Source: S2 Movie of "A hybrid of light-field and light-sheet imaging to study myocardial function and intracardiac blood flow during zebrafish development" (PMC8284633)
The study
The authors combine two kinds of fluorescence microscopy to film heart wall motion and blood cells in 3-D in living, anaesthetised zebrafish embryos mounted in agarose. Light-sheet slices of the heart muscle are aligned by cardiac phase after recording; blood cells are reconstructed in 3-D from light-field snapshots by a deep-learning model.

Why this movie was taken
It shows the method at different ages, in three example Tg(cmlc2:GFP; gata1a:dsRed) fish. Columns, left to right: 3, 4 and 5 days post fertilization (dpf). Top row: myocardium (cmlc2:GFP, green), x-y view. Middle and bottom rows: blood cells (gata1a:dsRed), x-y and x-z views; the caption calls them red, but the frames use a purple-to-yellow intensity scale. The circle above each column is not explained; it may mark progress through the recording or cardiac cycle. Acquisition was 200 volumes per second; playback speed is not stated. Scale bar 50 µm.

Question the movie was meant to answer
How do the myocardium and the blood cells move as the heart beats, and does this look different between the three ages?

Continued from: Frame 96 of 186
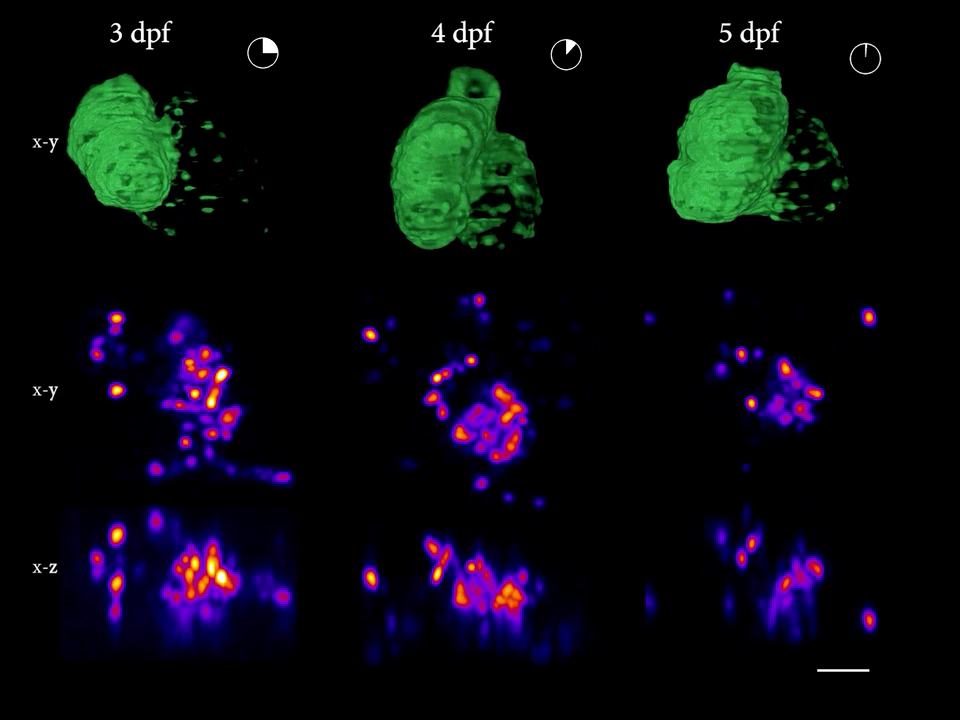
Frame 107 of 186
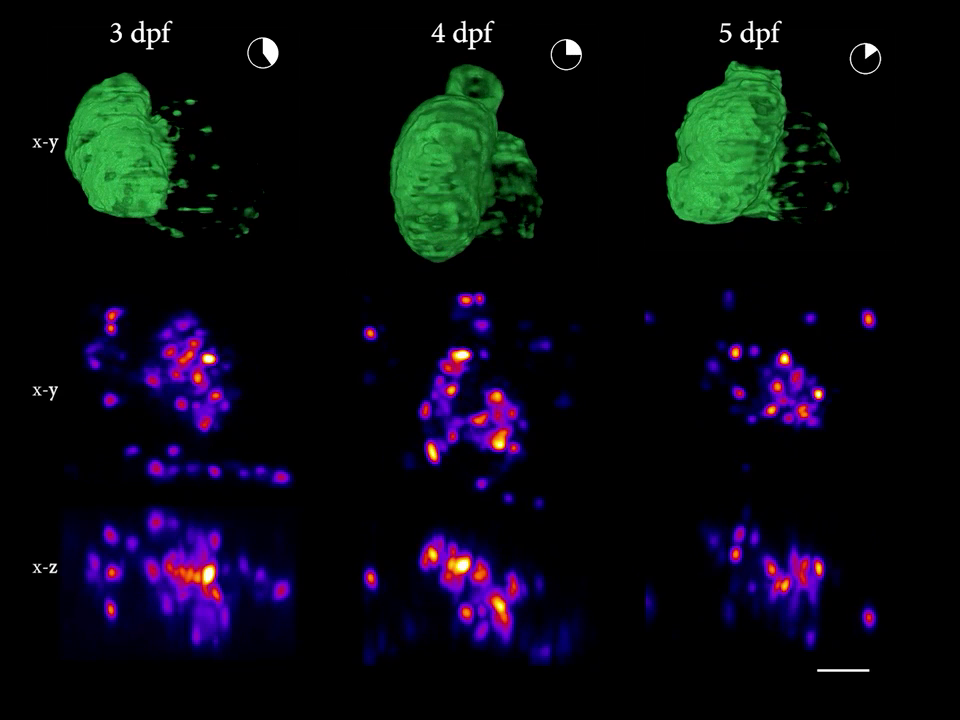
The next filling cycle is under way, led by the 4 dpf heart. Its atrial red cells bridge the presumed atrioventricular canal, then draw into streaks and spread both toward the outflow and toward a stretching apex. The ventricular myocardium lengthens and rounds out by about a tenth in outline while the atrial cluster thins and the atrial wall draws in, so atrial contraction is probably driving the pulse.

The 3 dpf heart follows more closely than in the first beat, as expected if its shorter cycle is catching up; the offset between fish is therefore not a fixed feature of age. Its atrial blood shifts toward the ventricle, whose outline already grows by about 8% although few red cells have crossed, and a cell appears near the canal. Behind the atrium, at least two cells first hover, then retreat to the presumed inlet as a gap opens. This repeat strengthens the case for atrial backflow.

At 5 dpf, the atrium gains cells and its cluster extends toward the ventricle, but few, if any, cross: filling is only beginning.

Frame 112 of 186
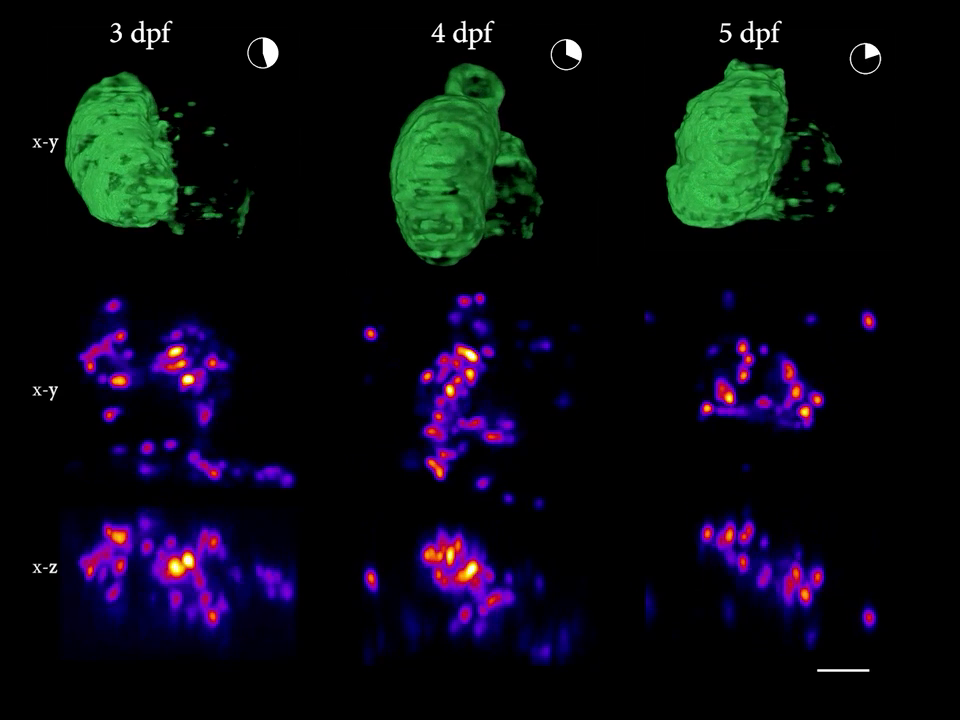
All three ventricles are now filling at once, as atrial contraction pushes blood through the presumed atrioventricular canals. At 5 dpf, filling goes from barely begun to rapid: red cells string out across the canal, then collect toward the far side of the ventricle, leaving a thinner atrial group and a faint trail in between. Its atrial GFP patches draw inward while the ventricle widens slightly, which fits active atrial emptying into relaxed muscle.

The 4 dpf heart is further along. Most atrial cells have crossed, leaving a small remnant near the canal, and cells spread along the ventricle as its apex lengthens a little.

At 3 dpf, a brief streak bridges the chambers, and the ventricle then gains cells and bulges downward and toward the atrium. Meanwhile a faint trail links the atrium's lower end to the presumed inlet, where a bright cell appears and then others gather. This again favours backflow during atrial contraction, although cells arriving from the veins could contribute. No comparable reflux is evident in the older fish, but their inlets are barely resolved: a faint, deep signal beside the 4 dpf apex, possibly inflow, is too weak to read for direction, and none is distinct at 5 dpf.

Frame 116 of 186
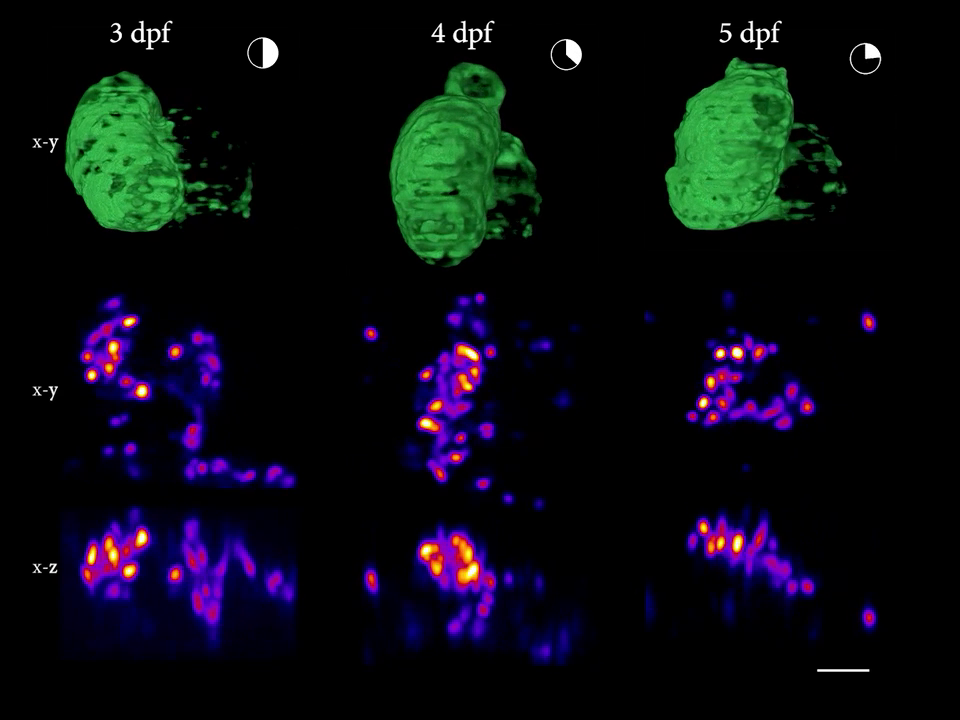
The contracting 3 dpf atrium now sends its main pulse into the ventricle, and its blood appears to split between two exits. Red cells in the atrial centre draw into a narrow streak through the presumed atrioventricular canal and pack the ventricle's atrial side. A slower arc of cells is left behind, probably along the atrial wall. Another group, seen first as the tail of the streak, then seems to turn toward the inlet, ending as a pair of cells with a faint trail back to the atrium. That trail favours backflow over venous arrival, although cells are not tracked individually. The ventricle swells and more gaps open in its GFP surface, repeating the stretch seen in the first beat.

At 5 dpf, cells keep crossing in a string, so the ventricle fills and widens toward the atrium while a few atrial cells remain. At 4 dpf, nearly all of the remnant has entered a distended ventricle whose shape hardly changes, so filling there is almost complete. Ejection is not evident in any of the three.

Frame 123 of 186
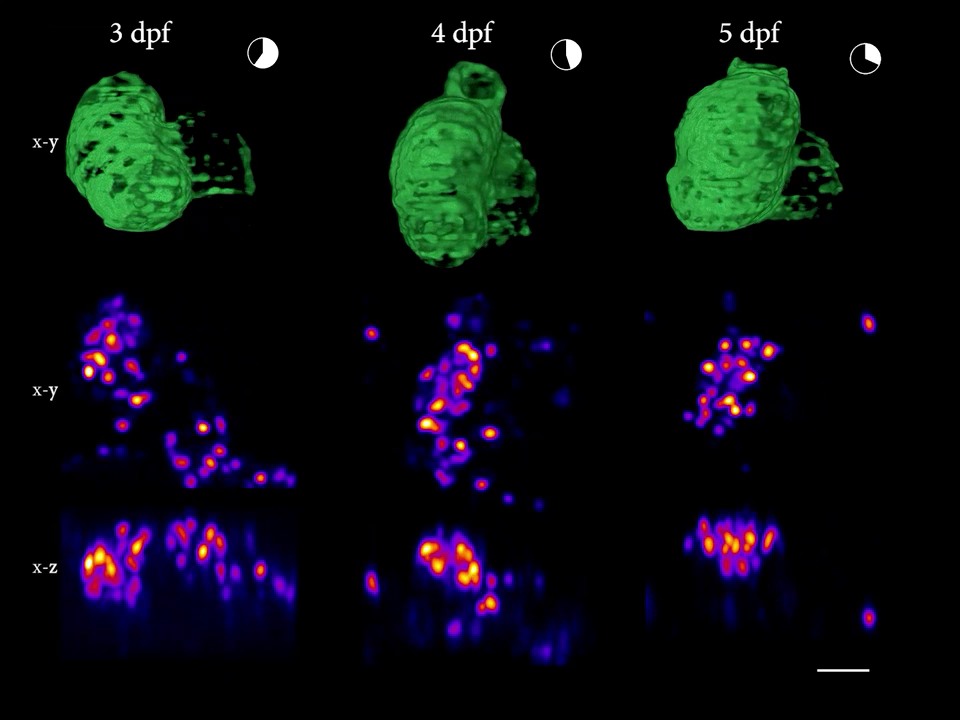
The 3 dpf atrium finishes contracting by squeezing its last blood out at both ends, and much of it goes backward. A few red cells run from the top of the remaining arc into the ventricle. The rest draw into a faint streak down the arc, rising through depth in x-z, and collect at the presumed inlet, where the group roughly doubles before slowing. This is the strongest evidence so far for reflux, and it shows that the arc was not merely slow blood left along the wall. Only about one cell remains near the canal. The far atrial wall becomes a more continuous GFP band, probably because shortened muscle is thicker.

At 5 dpf, the last file crosses completely, with no visible backflow. The ventricle widens toward the atrium and its cells spread out, so filling is essentially complete.

The 4 dpf ventricle stays distended with little cell movement, the end-diastolic pause again, while a cell brightens on its atrial side, perhaps early refilling.

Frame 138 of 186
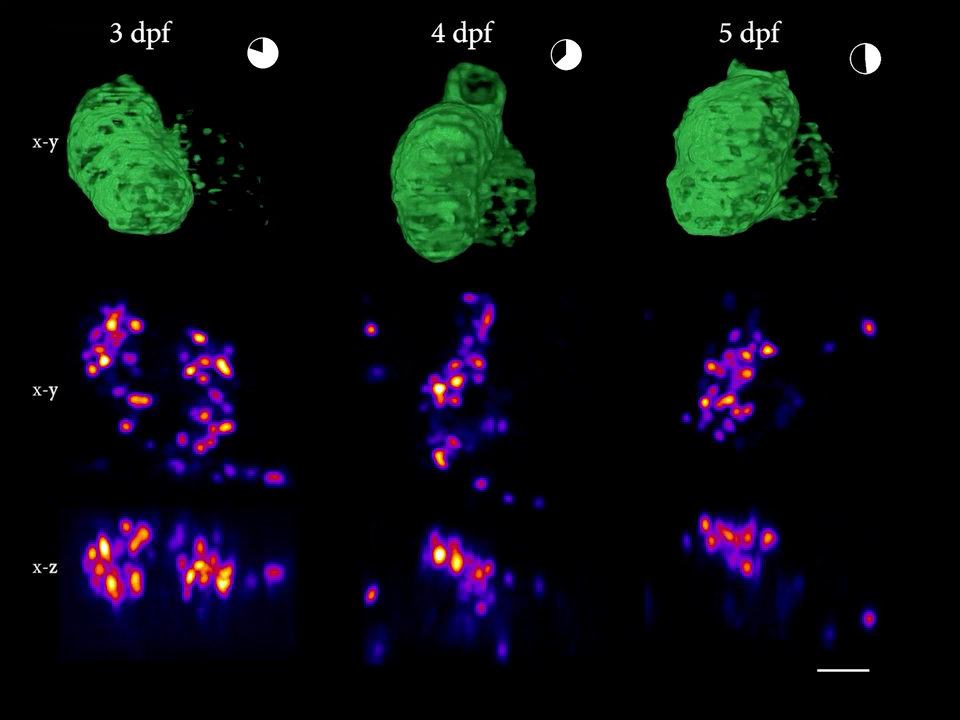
The 3 dpf atrium relaxes and takes back the blood it has just pushed out. The red cells that collected at the presumed inlet reverse, climb steadily toward the canal and stop short of it. Others follow until a continuous column fills the atrium, whose GFP patches scatter and thin as the wall stretches. Cells that reflux and then return add nothing to forward output, so part of this atrium's stroke is probably wasted. Its ventricle also begins to shift cells toward the outflow end while its GFP gaps partly close, suggesting early systole.

The 4 dpf ventricle is now ejecting. Red cells run into the outflow neck as a file, which then thins, while the apex shortens and a small apical group lags behind. Its atrial wall rounds out, but the atrial-side cell dims, so red-cell refilling is still slight.

The 5 dpf ventricle stays full with little cell movement for most of the interval, in its end-diastolic pause; only at the end does a faint trail reach into the outflow and its red-cell signal start to fall, as ejection begins. Its atrial wall rounds outward and faint signal appears inside, consistent with early refilling.

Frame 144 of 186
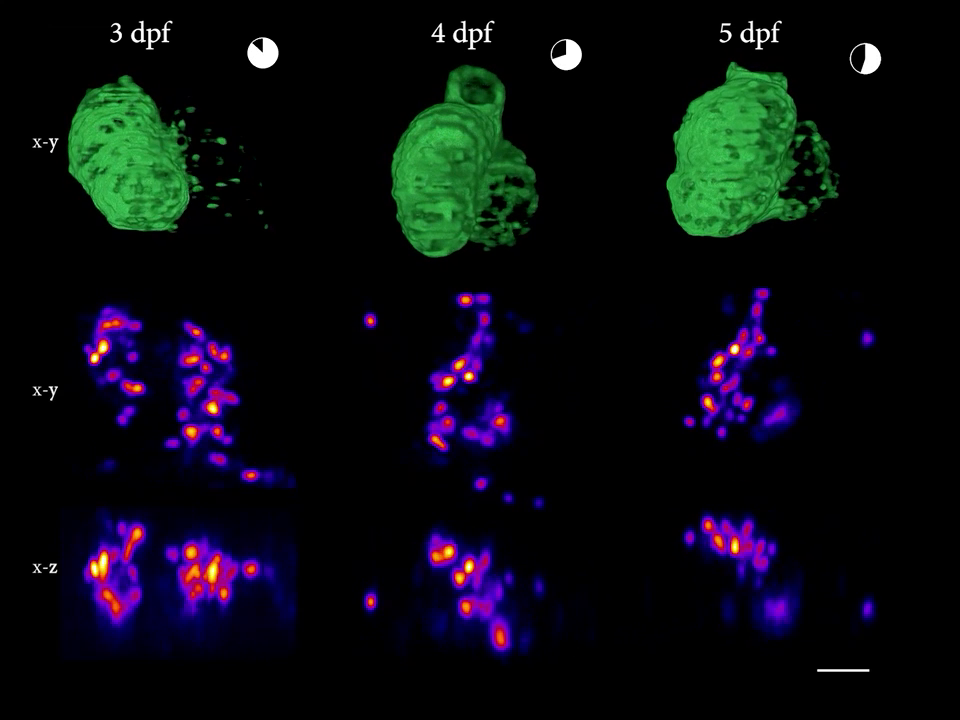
All three ventricles are now in systole while their atria refill. The 5 dpf ejection gathers: red cells nearest the outflow file into it, followed by cells from mid-chamber, while those nearest the apex barely move. Its ventricle narrows only slightly, so ejection is still early. At 4 dpf, a file runs up the neck and partly clears as the apex shortens, and the lagging apical group begins to climb. At 3 dpf, the apical and atrial-side walls draw in, the lower ventricular cells shift steadily toward the outflow end, and the chamber's red-cell signal falls by about a quarter. Blood is therefore probably already leaving, which supports the systole suspected before, although no cell is seen passing out.

The 3 dpf inlet keeps feeding its crowded atrium one cell after another. Refilling is no longer slight at 4 dpf, where atrial cells multiply, and a diffuse signal grows in the 5 dpf atrium. In both, this blood lies deeper than the ventricle in x-z, unlike at 3 dpf, perhaps reflecting cardiac looping or simply mounting angle. Depth may also dim these cells, so early refilling could be underestimated.

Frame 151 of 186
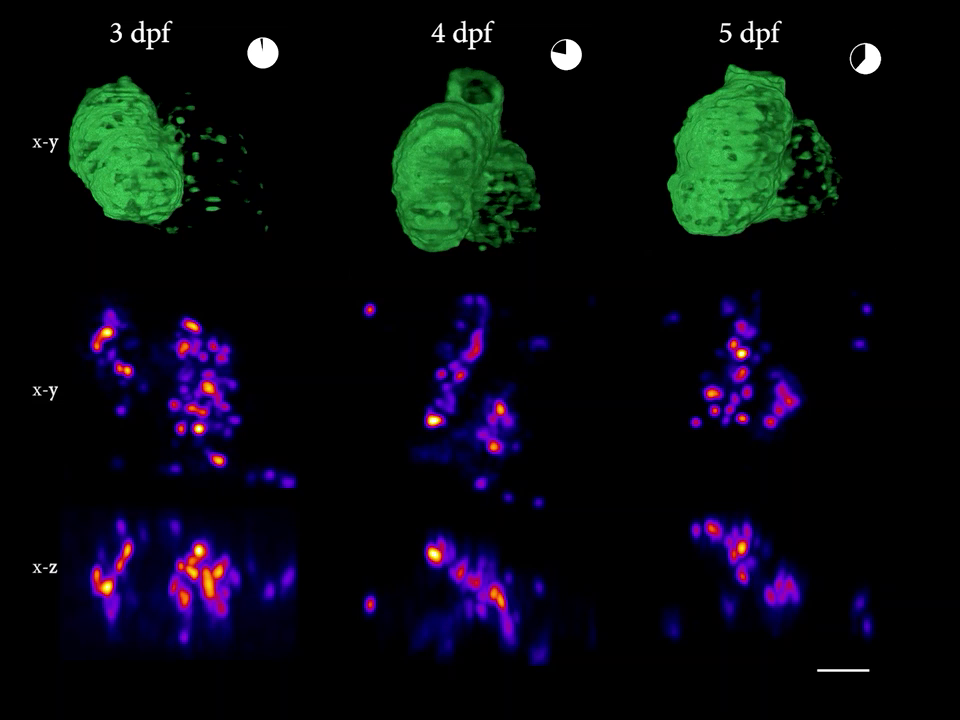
The three ventricles are ejecting at different stages of systole. The 3 dpf ventricle now clearly empties: its apex and atrial side draw in and its red cells fall to about half, the remainder collecting toward the outflow end. Its atrium is already packed, and an inlet cell creeps into the atrial base as others line up behind it.

At 4 dpf, contraction has reached the apical blood. The lagging group climbs and merges into one thinning file that ends in a short streak at the neck, while the apex shortens slightly. At 5 dpf, two successive short files leave through the outflow and clear, yet the cells nearest the apex hardly move, repeating the base-to-apex order of the first beat.

The diffuse signal in the 5 dpf atrium resolves into several cells as it shifts toward ventricular depth, supporting the idea that depth hides early refilling. Faint cells also pass outside the older hearts during ejection, as in the first beat, possibly in pulsing vessels.

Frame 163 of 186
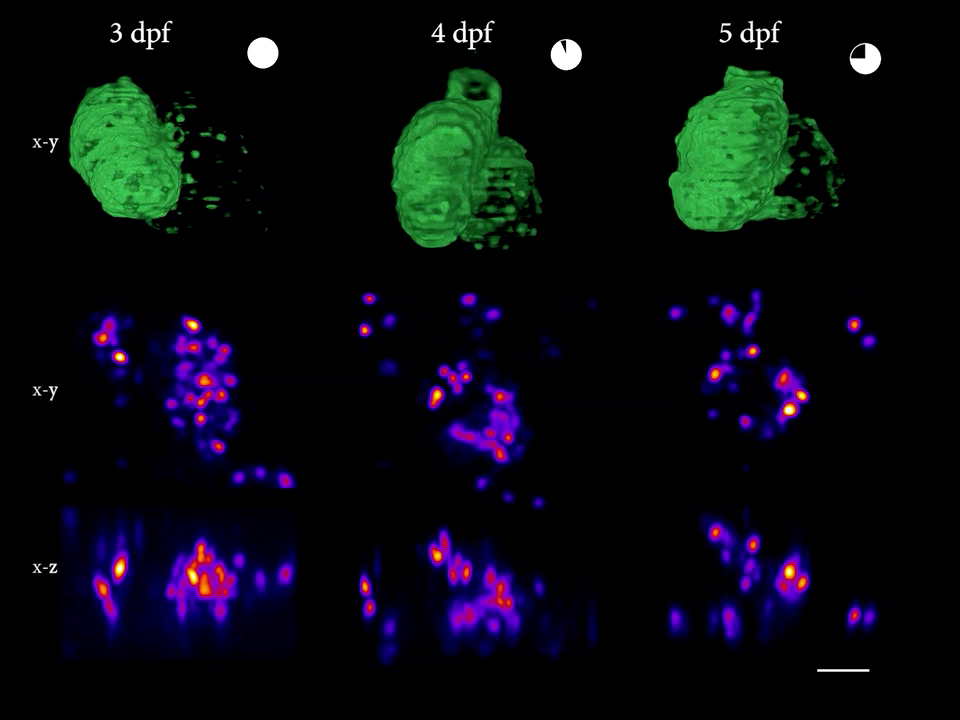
The 4 and 5 dpf ventricles push on toward end-systole as their atria load. At 5 dpf, red cells leave the outflow in three brief streaks, the first the brightest. Contraction then reaches the apical blood: a ring of cells that had barely moved climbs and thins to about five, though one cell nearest the atrium again hardly moves, as in the first beat. At 4 dpf, the file breaks up as cells clear the neck, leaving a small, slowing mid-ventricular group. Both apices shorten slightly.

The 4 dpf atrium changes most. Its compact cluster spreads into a broad mass, and the deep, diffuse signal resolves into cells, which again suggests that depth hides early refilling. At 5 dpf the atrial cells brighten along a curve, probably the wall.

The 3 dpf ventricle sheds a few more cells, then everything in that column freezes with its circle full. Its recording has probably ended after two beats of about 78 frames, so the stillness is not a cardiac pause.

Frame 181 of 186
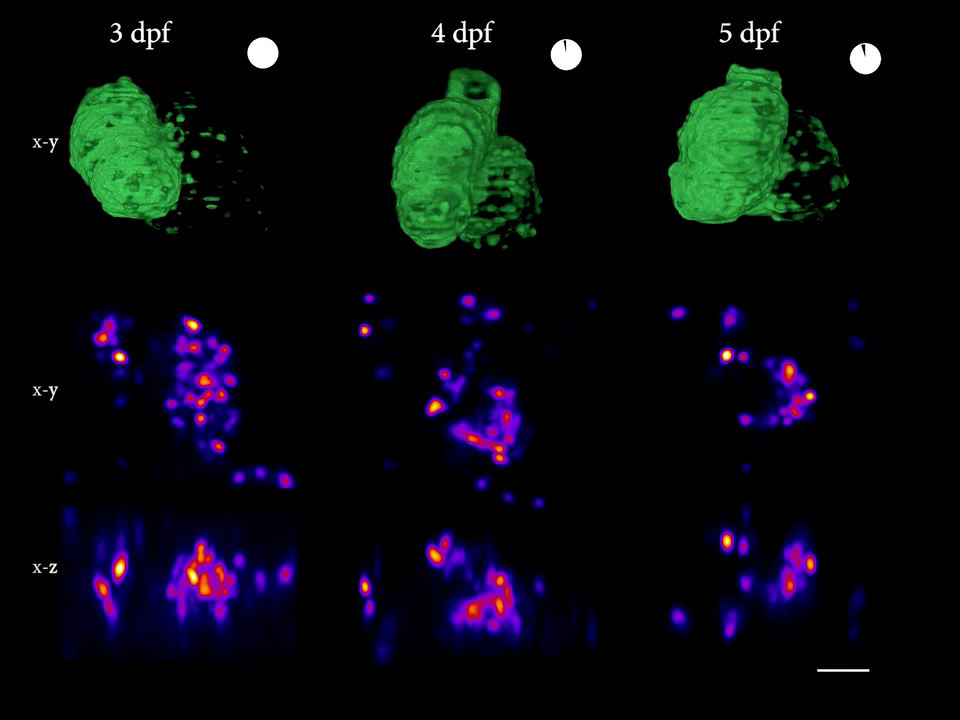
The 5 dpf ventricle finishes its second ejection while its atrium reloads. Two red cells leave one after the other through the outflow early on. Another climbs from the chamber's side toward it, then stops short beside a second cell and stays there, so forward flow has probably fallen to nearly zero as contraction ends. Neither cell falls back, giving no sign of outflow reflux. The cell nearest the atrium again hardly moves. The apex shortens a little further, while the atrial GFP patches spread outward and cells multiply into a curved band, probably along the stretching wall.

The 4 dpf ventricle loses a few more cells near the neck, then that column freezes just before its circle completes. Like the still-frozen 3 dpf column, this probably marks the end of recording, not a cardiac pause.

All three fish thus show the same alternation of atrial and ventricular filling over two beats. Apparent inlet reflux stood out only at 3 dpf, but the inlet is clearly in view only there, and one fish per age cannot show that it is developmental.

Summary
The embryonic heart is two muscular pumps in series. The atrium fills from the veins and contracts to load the relaxed ventricle, which then ejects while the atrium refills. Two beats are shown per fish.

At frame 1 the atria hold most of the red cells. The 5 dpf ventricle fills at about frames 12–29 and the 4 dpf at 19–33; both then stay full until about 40–45 and eject until about 77. The 3 dpf ventricle fills at about 29–43 and ejects at about 57–81. At 96 all three atria are loaded and the ventricles nearly emptied.

The second beat fills the ventricles at about 103–118. They empty from about 125 at 4 dpf, 137 at 5 dpf and 139 at 3 dpf. The 3 dpf column freezes at 155 and the 4 dpf column at about 167, probably where the recordings end.

Wall shape recurs after about 78, 85 and 93 frames at 3, 4 and 5 dpf. If each frame is one volume at 200 per second, as in a companion movie whose clock advances 5 ms per frame, beats last about 0.39, 0.43 and 0.47 s.

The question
The movie answers partly. It clearly shows how wall and blood move together: ventricular muscle stretches as atrial blood enters (frames 12–43, 103–118), then shortens as red cells leave (45–81, 125–181). Between emptiest and fullest, the ventricular outline grows by about 31% at 3 dpf and 13–14% at 4 and 5 dpf, while red-cell signal changes several-fold. Red cells move in fast pulses separated by pauses. The second beat's walls closely resemble the first without being identical, so this is not one looped cycle; phase alignment still makes the blood's repetition the stronger evidence.

The sequence is shared by all ages. The 3 dpf heart differs in its shorter cycle, larger outline change and apparent inlet reflux (27–45, 110–123), and the older hearts show a clearer outflow path. With one fish per age, unequal views and uncertain cell counts, these differences cannot be attributed to development.

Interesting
1. The 3 dpf atrium pushes blood backward into its inlet, then takes it back (frames 27–60, 105–138). This may reflect an incompetent inlet that wastes part of the atrial stroke. In the companion movie of three other 3 dpf fish, the authors mark flow reversal in one fish, in its emptying atrium and, at another phase, in its ventricle. In earlier zebrafish work, reversing flow was most pronounced at the atrioventricular canal on days two and three (PMC2773122), a different site. Confidence is high for reflux in this fish, low for age dependence: the 5 dpf inlet is not resolved, and a faint, deep signal beside the 4 dpf apex also builds up during atrial contraction and joins the atrium as it refills (22–66). Tracking individual cells at the inlet in many fish per age would test it.

2. Ventricular blood leaves from near the outflow first, while apical cells lag and one near the atrium hardly moves (frames 55–76, 144–181, clearest at 5 dpf). A slow-flow recess, perhaps between early trabeculae, could explain this; simulations of trabeculated zebrafish ventricles find oscillating shear in the grooves (PMC5679653) and vortices between trabeculae (PMC6463151). Confidence is moderate for the pattern, low for the cause. Velocity mapping with calcium imaging, and comparison with trabeculation-deficient *erbb2* mutants, would help.

3. The 3 dpf ventricular GFP surface opens gaps when full (frames 41–57, 117–133) that close as it empties (77, 153); smaller gaps appear in the full 4 and 5 dpf ventricles. Stretch-thinned wall is likely, but rendering threshold could exaggerate it. Membrane-labelled cardiomyocytes would allow local thickness and strain to be measured.

